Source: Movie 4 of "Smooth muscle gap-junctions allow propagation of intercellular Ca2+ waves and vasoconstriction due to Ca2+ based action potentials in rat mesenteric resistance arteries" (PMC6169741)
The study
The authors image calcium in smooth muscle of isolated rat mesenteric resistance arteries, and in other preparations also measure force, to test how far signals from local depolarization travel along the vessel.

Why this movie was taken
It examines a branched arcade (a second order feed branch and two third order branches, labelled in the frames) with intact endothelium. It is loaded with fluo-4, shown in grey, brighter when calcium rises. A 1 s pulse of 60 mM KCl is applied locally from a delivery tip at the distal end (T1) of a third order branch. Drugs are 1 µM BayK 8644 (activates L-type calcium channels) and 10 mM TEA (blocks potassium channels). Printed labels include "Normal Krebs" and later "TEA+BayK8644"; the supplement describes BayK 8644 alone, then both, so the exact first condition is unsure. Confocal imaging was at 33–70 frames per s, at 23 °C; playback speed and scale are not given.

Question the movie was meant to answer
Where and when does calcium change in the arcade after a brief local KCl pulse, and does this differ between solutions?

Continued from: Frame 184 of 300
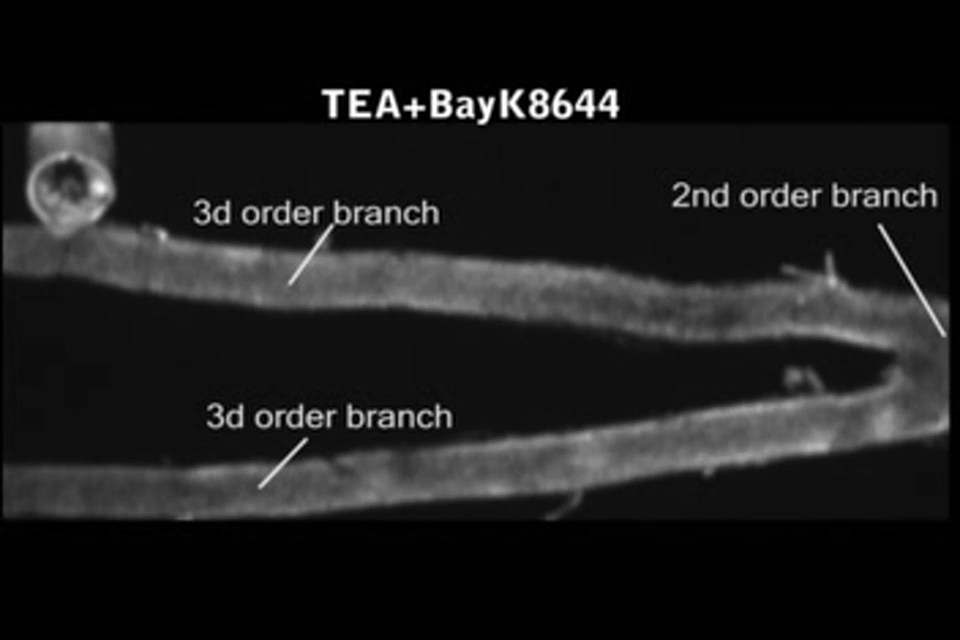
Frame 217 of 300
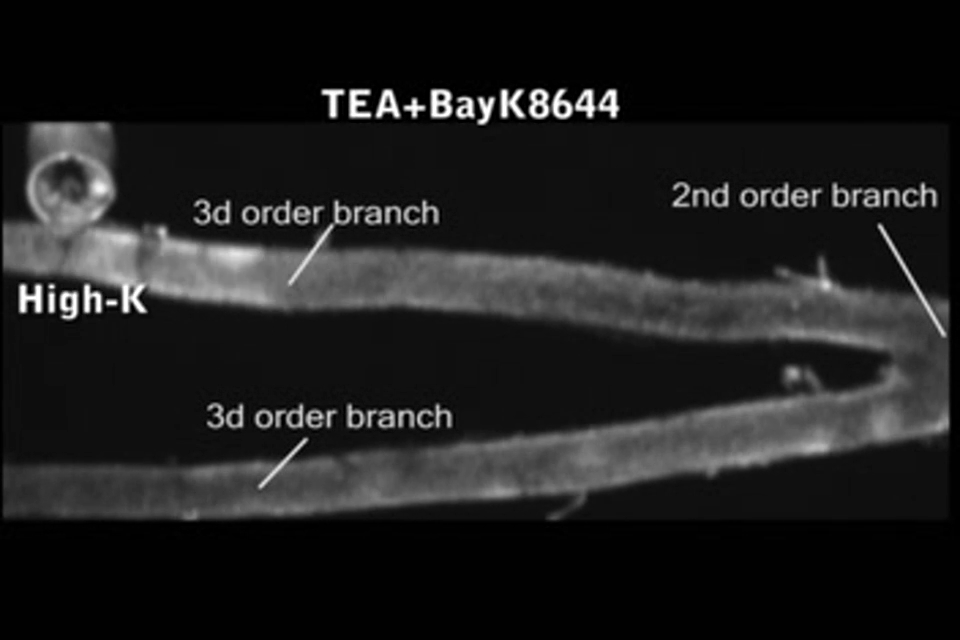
The smooth muscle in TEA with BayK 8644 has relaxed, regained its excitability and is launching another calcium spike. First both branches finish clearing calcium and settle low and even for about 3 s, with no spontaneous firing, while they widen by several percent and the treated branch straightens, so relaxation trails calcium by a second or more. Then a new High-K pulse raises fluo-4 strongly around the tip as soon as the label appears, and one frame later the edge of raised calcium stands about a quarter of the way to the junction.

The response stops at a sharp edge across the whole vessel, with no fading toward it, so neighbouring muscle cells are probably recruited together through gap junctions. It repeats the start of the first spike. Enough L-type channels are evidently available again.

The dim circumferential band near the tip reappears in the same place, supporting a fixed group of poorly loaded or weakly responsive cells. The junction and sister branch remain quiet.

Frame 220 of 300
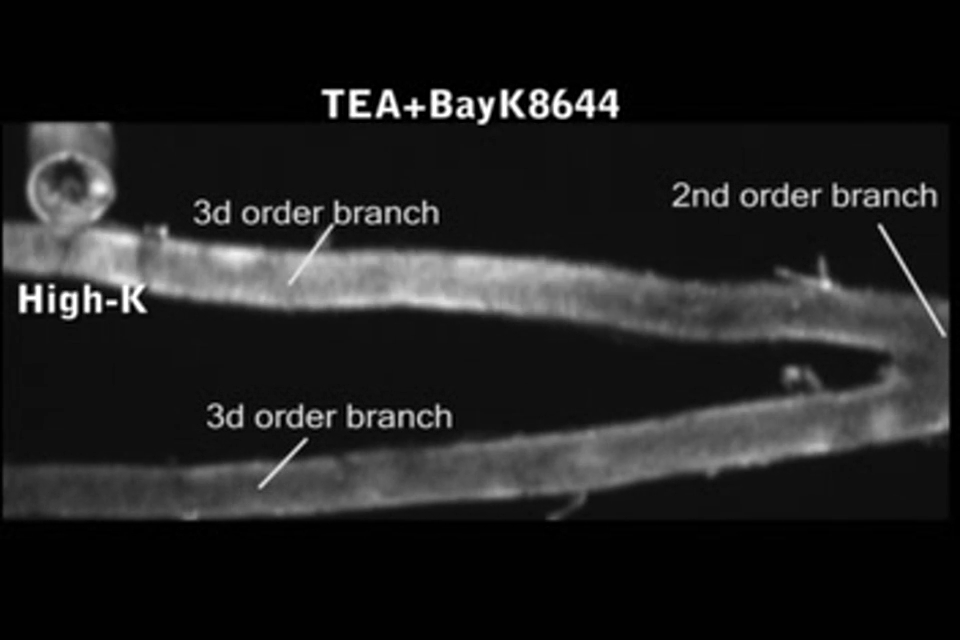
The second calcium spike is now conducting along the treated branch. In three frames, about 0.3 s, fluo-4 lights each stretch in turn, from a quarter of the way to about two thirds of the way to the junction. The front covers roughly one and a half to two vessel widths per frame without clearly slowing or weakening, the same pace as the first spike here. That argues against spreading potassium or passive current, and is far faster than the calcium waves known to diffuse within single muscle cells. Probably current through gap junctions, perhaps helped by endothelium, brings each stretch to threshold and its own L-type channels renew the spike.

Cells just behind the front reach nearly full brightness within a frame or two, and calcium stays high back to the tip. The path and direction repeat the first spike's. The junction and sister branch remain quiet, and the wall has not clearly moved or narrowed.

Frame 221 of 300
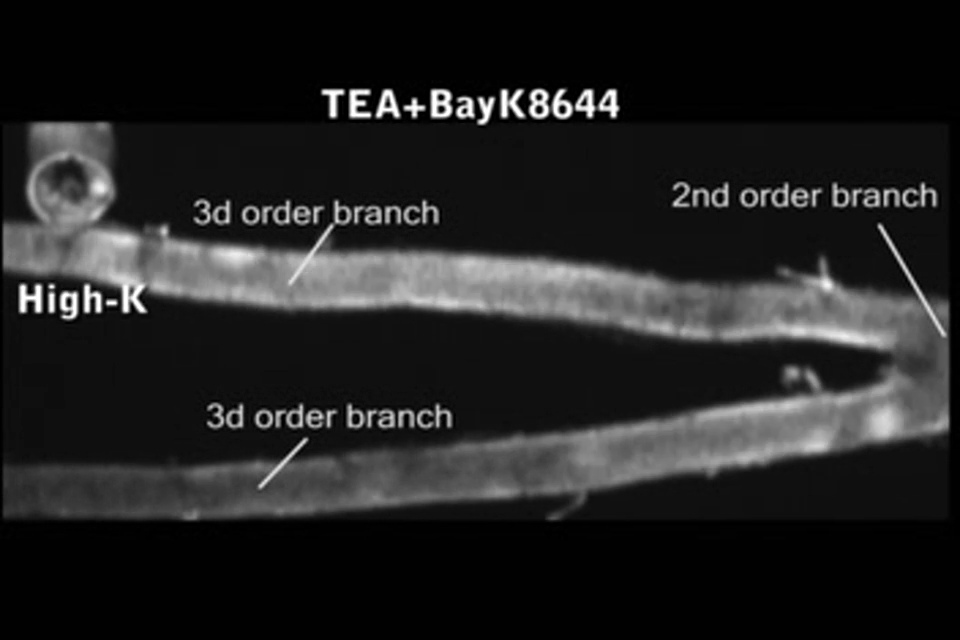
The second calcium spike has now crossed the junction and is recruiting smooth muscle in the sister branch. Within one frame, fluo-4 rises along the last third of the treated branch, in the visible feed vessel and along the near part of the sister branch, whose far half stays quiet. The High-K label is still on, yet the sister branch again responds from the junction outward, which favours conducted current over drifting potassium.

This jump covers several times the distance of each preceding frame, and the pause of the first spike is missing. The first spike needed about five frames for the same stretch, although both spikes ran at the same pace up to it, so the likeliest reading is that a few frames are missing here. Nearly simultaneous firing of cells already brought close to threshold is the alternative. The movie therefore cannot say whether the junction delay has changed.

The persistent bright patch at the sister's base brightens further, suggesting responsive, well-loaded cells. The dim band near the bend reappears without blocking conduction.

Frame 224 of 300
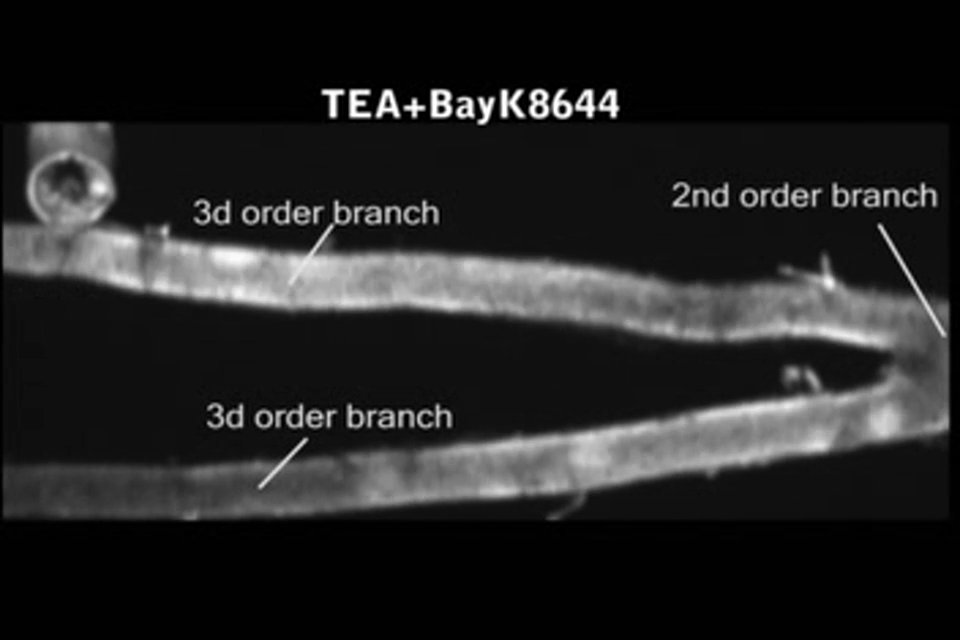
The smooth muscle near the tip now fires again while the second calcium spike is still travelling down the sister branch, so two fronts are in the arcade at once. The leading front passes the middle of the sister and approaches its far half at about the first spike's pace there, without obvious weakening, so each stretch probably still renews the spike through its own L-type channels.

Behind it, calcium on the junction side of the tip had levelled off. In the last two frames it steps up again by about a fifth, with a new edge that moves from the tip to over a third of the way to the junction. This is a third spike, launched from the same potassium pulse. Probably muscle still depolarized near the tip re-fires once enough L-type channels have recovered, and the new calcium adds to what has not yet been cleared.

The High-K label disappears only at the end of the interval. The dim circumferential band near the tip stands out more as its neighbours brighten, again without blocking either spike.

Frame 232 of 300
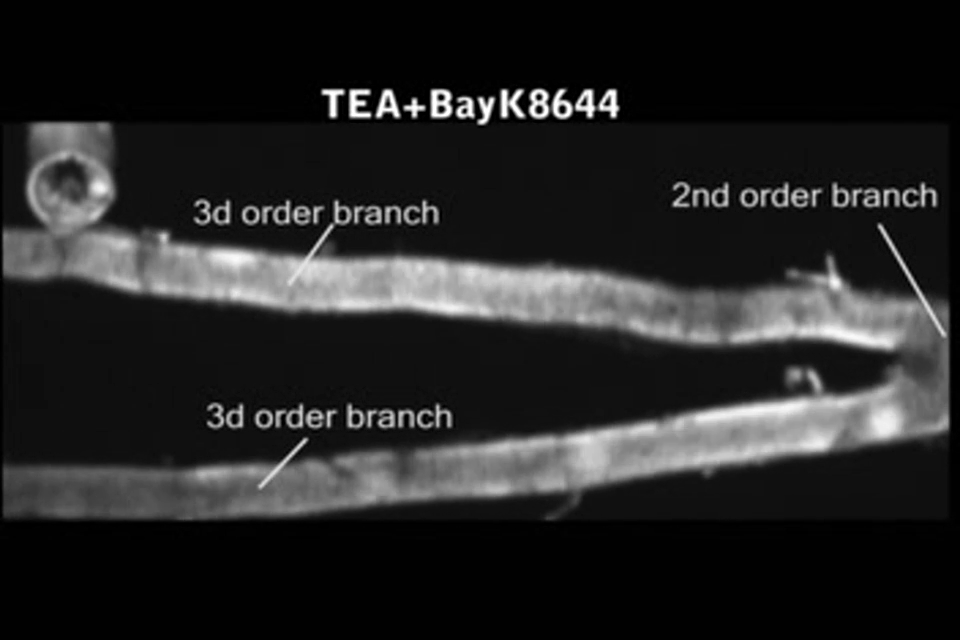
The third calcium spike now follows the second through the arcade. The second completes its run first: within about five frames its front reaches the visible end of the sister branch, where the dim far stretch rises by over a third, much as in the first spike. Those cells therefore respond, and are probably poorly loaded or out of focus.

Meanwhile the third front runs the rest of the treated branch in about four frames, adding a step to calcium that is still high. It then waits two or three frames at the junction before the near half of the sister branch steps up in turn, again from the base outward. This delay resembles the first spike's, which supports a real slowing where the branches meet the larger feed vessel and current is drawn off.

Calcium in the treated branch then starts to ease. Both branches narrow progressively, by several percent over the interval, and the treated branch bows toward its sister, so the muscle is beginning to contract behind the calcium.

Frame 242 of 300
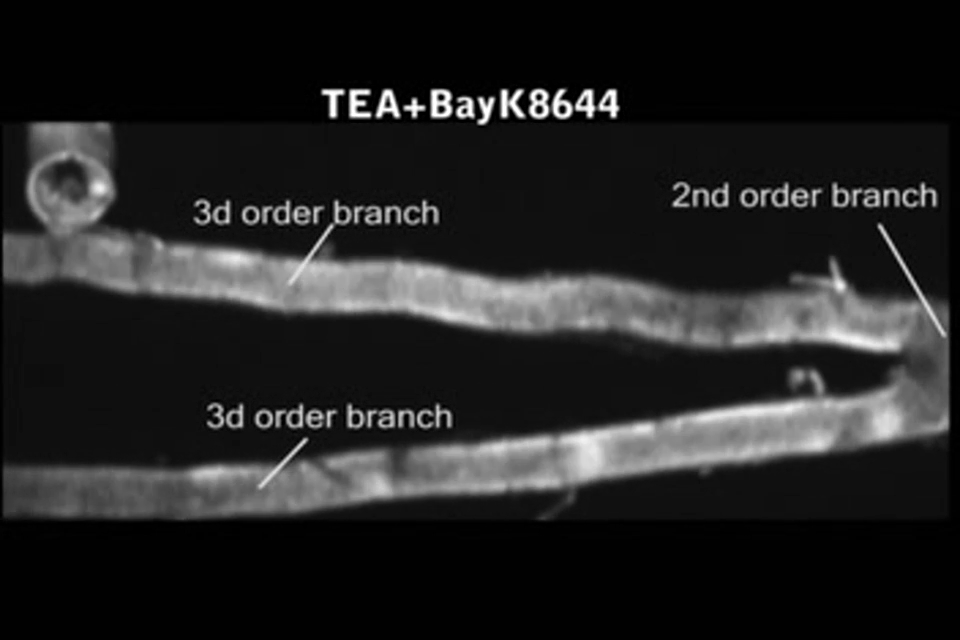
The third calcium spike runs down the sister branch to its far end while the muscle of both branches contracts. The front steps along the sister over about ten frames, roughly a second and slower than the second spike there, perhaps because channels had little time to recover. Each stretch, the dim far one included, gains a further step of calcium on top of the last.

The middle of the treated branch bows progressively toward its sister, so the nearly straight vessel becomes wavy, and both branches keep narrowing, now about a tenth or more below their diameter before the pulse. Narrowing together with bending points to contraction and not passive shifting. Clear bending comes more than a second after the calcium rise, a lag that fits the known slower steps of calmodulin binding, myosin phosphorylation and crossbridge cycling. Muscle squeezing a vessel held at both ends could lengthen its wall and make it buckle; this is a guess, although a denuded artery in a companion movie also becomes wavy after its waves.

Fluo-4 in the treated branch begins to fall gently while the bend grows.

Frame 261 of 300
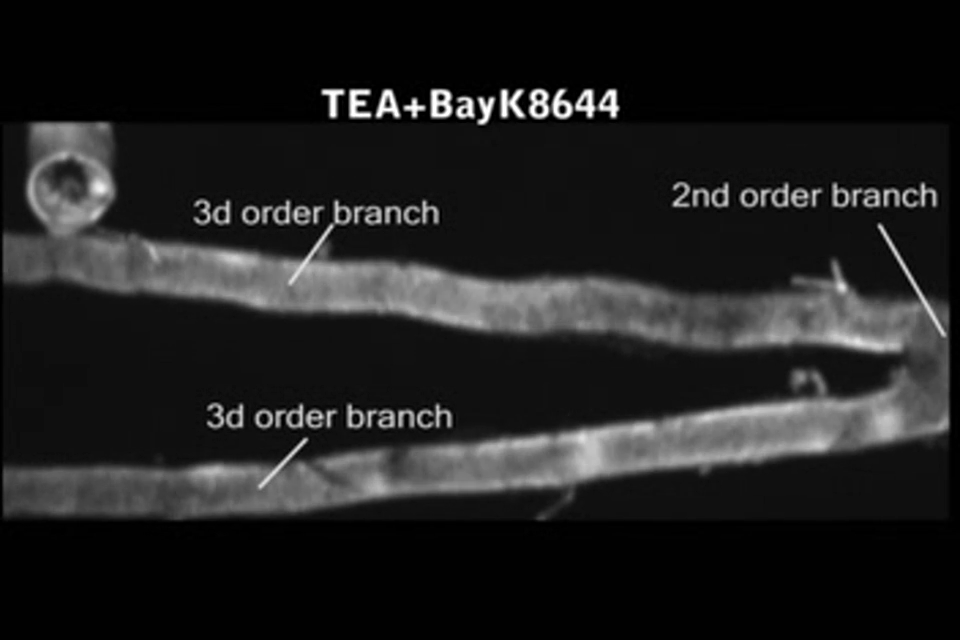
The smooth muscle in both branches is now clearing the calcium left by the two spikes of the second pulse, while contraction reaches its peak. The third spike has just reached the sister's far end. After it, over nearly 2 s, fluo-4 falls smoothly with no new front or flash, and the treated branch, which fired first, looks further recovered than the near half of its sister. L-type entry has probably dropped below removal by pumps and exchangers.

Both branches reach their narrowest, about a tenth below their diameter before the pulse in the treated branch and a sixth in the sister, and the bend in the treated branch stops growing. They hold this shape as calcium falls, which fits force outlasting the calcium signal, because myosin must be dephosphorylated and crossbridges must detach before muscle relaxes. The constriction is larger than after the first pulse, as expected if two spikes in quick succession add their calcium.

The dim circumferential bands lose contrast as their neighbours fade, again as expected of cells that reported little rise.

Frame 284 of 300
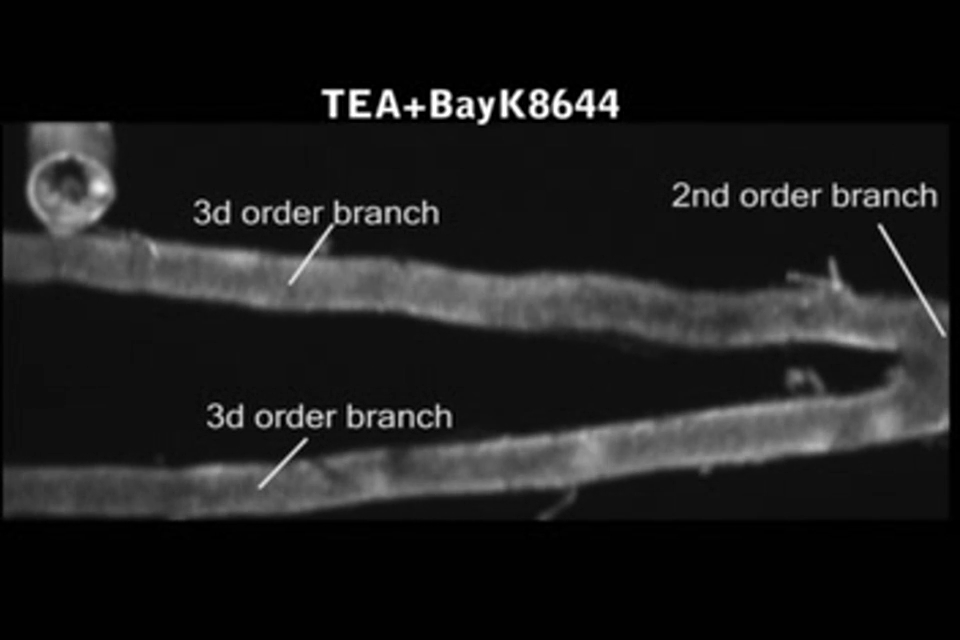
The smooth muscle in both branches is now approaching its resting calcium and is beginning to relax. Over about 2 s, fluo-4 keeps falling smoothly, with no new front or flash. The near half of the sister branch, which lagged before, loses most of its excess and approaches the treated branch, so clearance continues everywhere the spikes passed, without a travelling edge. Pumps and exchangers therefore probably outpace what is left of L-type entry, even with BayK 8644 and TEA present.

The bend in the treated branch now eases slightly, its middle drifting back away from the sister, and both branches widen by a few percent, but the wall is still wavy and well narrower than before the pulse. This partial recovery, well behind the calcium fall, fits slow myosin dephosphorylation and crossbridge detachment at 23 °C. It makes a permanent passive displacement less likely.

The sister's bright patches persist faintly, again favouring fixed differences between cells.

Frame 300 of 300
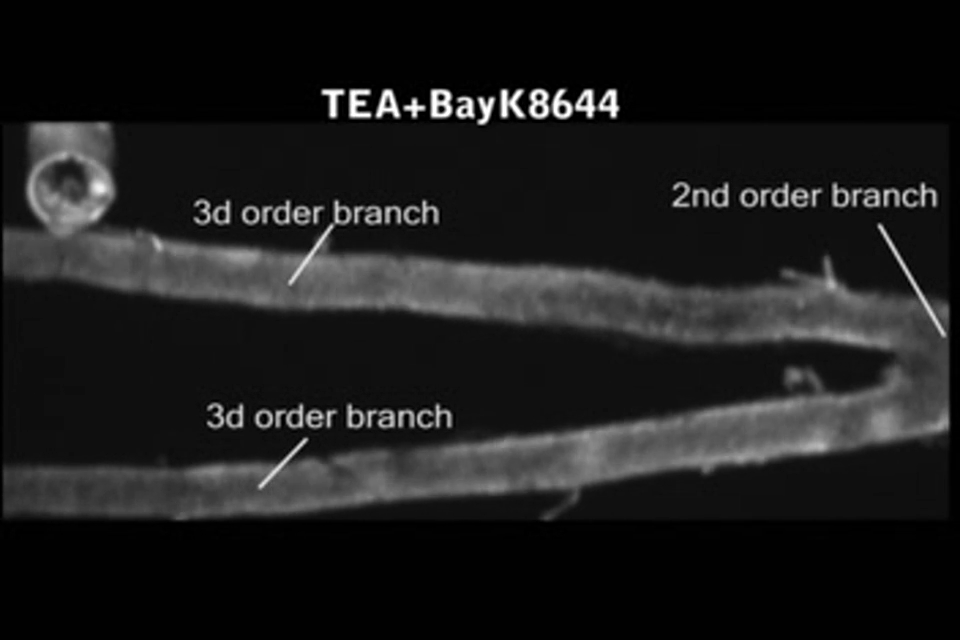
The smooth muscle of both branches is now relaxing while its calcium has almost finished falling. Over about 1.5 s, the waviness in mid-branch smooths out steadily and the treated vessel becomes nearly straight again, and both branches widen by a few percent, whereas fluo-4 drops only slightly. Shape thus recovers mostly after calcium does, as expected if myosin is dephosphorylated and crossbridges detach slowly. The diameter is still below its value before the pulse at the end, so relaxation is not complete. Bend and narrowing came and went together after conducted spikes, which makes contraction their likely cause; elastic recoil probably helps the return.

No spontaneous spike follows, so the drugged arcade again rests until stimulated. Across the movie, the first solution kept the potassium response near the tip, while in TEA with BayK 8644 one pulse launched a single spike and the next launched two, each crossing the junction and running the visible length of the sister branch. Endothelium was intact throughout, so its share in carrying the current is not tested here.

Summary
Arterial smooth muscle admits calcium through L-type channels when depolarized, while potassium efflux restrains excitation and gap junctions share current between cells. The 1 s pulse label lasts 15, 10 and 8 frames, so a frame is roughly 0.07–0.1 s and times are approximate. In the first solution, potassium raised calcium only near the tip (frames 19–45), and about two thirds of the rise cleared by frame 68. Another recording, in TEA with BayK 8644, began with muscle low in calcium and still relaxing. The next pulse launched one calcium spike, which ran the treated branch, paused at the junction and reached the far end of the sister branch (frames 130–148). A later pulse launched two in succession (frames 216–229 and 223–243), the third spike adding calcium on top of the second. After each pulse both branches narrowed, by about a tenth and then by up to a sixth, and the treated branch bowed. They relaxed well behind the fall in calcium. The drugs probably turned a local response into a regenerative one, renewed cell to cell, that contracts muscle far from the stimulus.

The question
The movie answers most of this. In the first solution calcium rises only near the tip, whereas in TEA with BayK 8644 it travels through the treated branch, junction and whole visible sister branch, three times after two pulses. The sister branch responds from the junction outward, without obvious weakening, which favours a conducted spike over drifting potassium. The movie cannot assign this to either drug, because no BayK-alone label appears and the first condition is uncertain. The recordings are spliced (frames 14–15 and 68–69), and the vessel lies differently in the first response, so potassium delivery may have differed. Voltage is not measured. Endothelium is intact here; a companion movie shows similar waves in a denuded artery in the same drugs, so endothelium is probably not required.

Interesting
1. The second pulse evokes two spikes, the first only one. Muscle near the tip may re-fire if potassium keeps it depolarized until L-type channels recover. I am confident of the two fronts, less of the cause. Voltage recording at the tip and pulses of graded length would test it.

2. The first and third spikes each wait two or three frames at the junction. Current drawn off by the feed vessel may delay threshold in the sister. The second spike seems to cross within one frame (220–221), but frames are probably missing there, so confidence is moderate. Raw timestamps and voltage recording across the junction would test it.

3. Both branches narrow, and the treated one buckles, as calcium is already falling; they relax mostly after it. The constriction is larger after two spikes than one, suggesting that spike number sets force. I am fairly confident that this is contraction. Blocking myosin with blebbistatin while keeping the spikes, or measuring force with counted spikes, would test it.

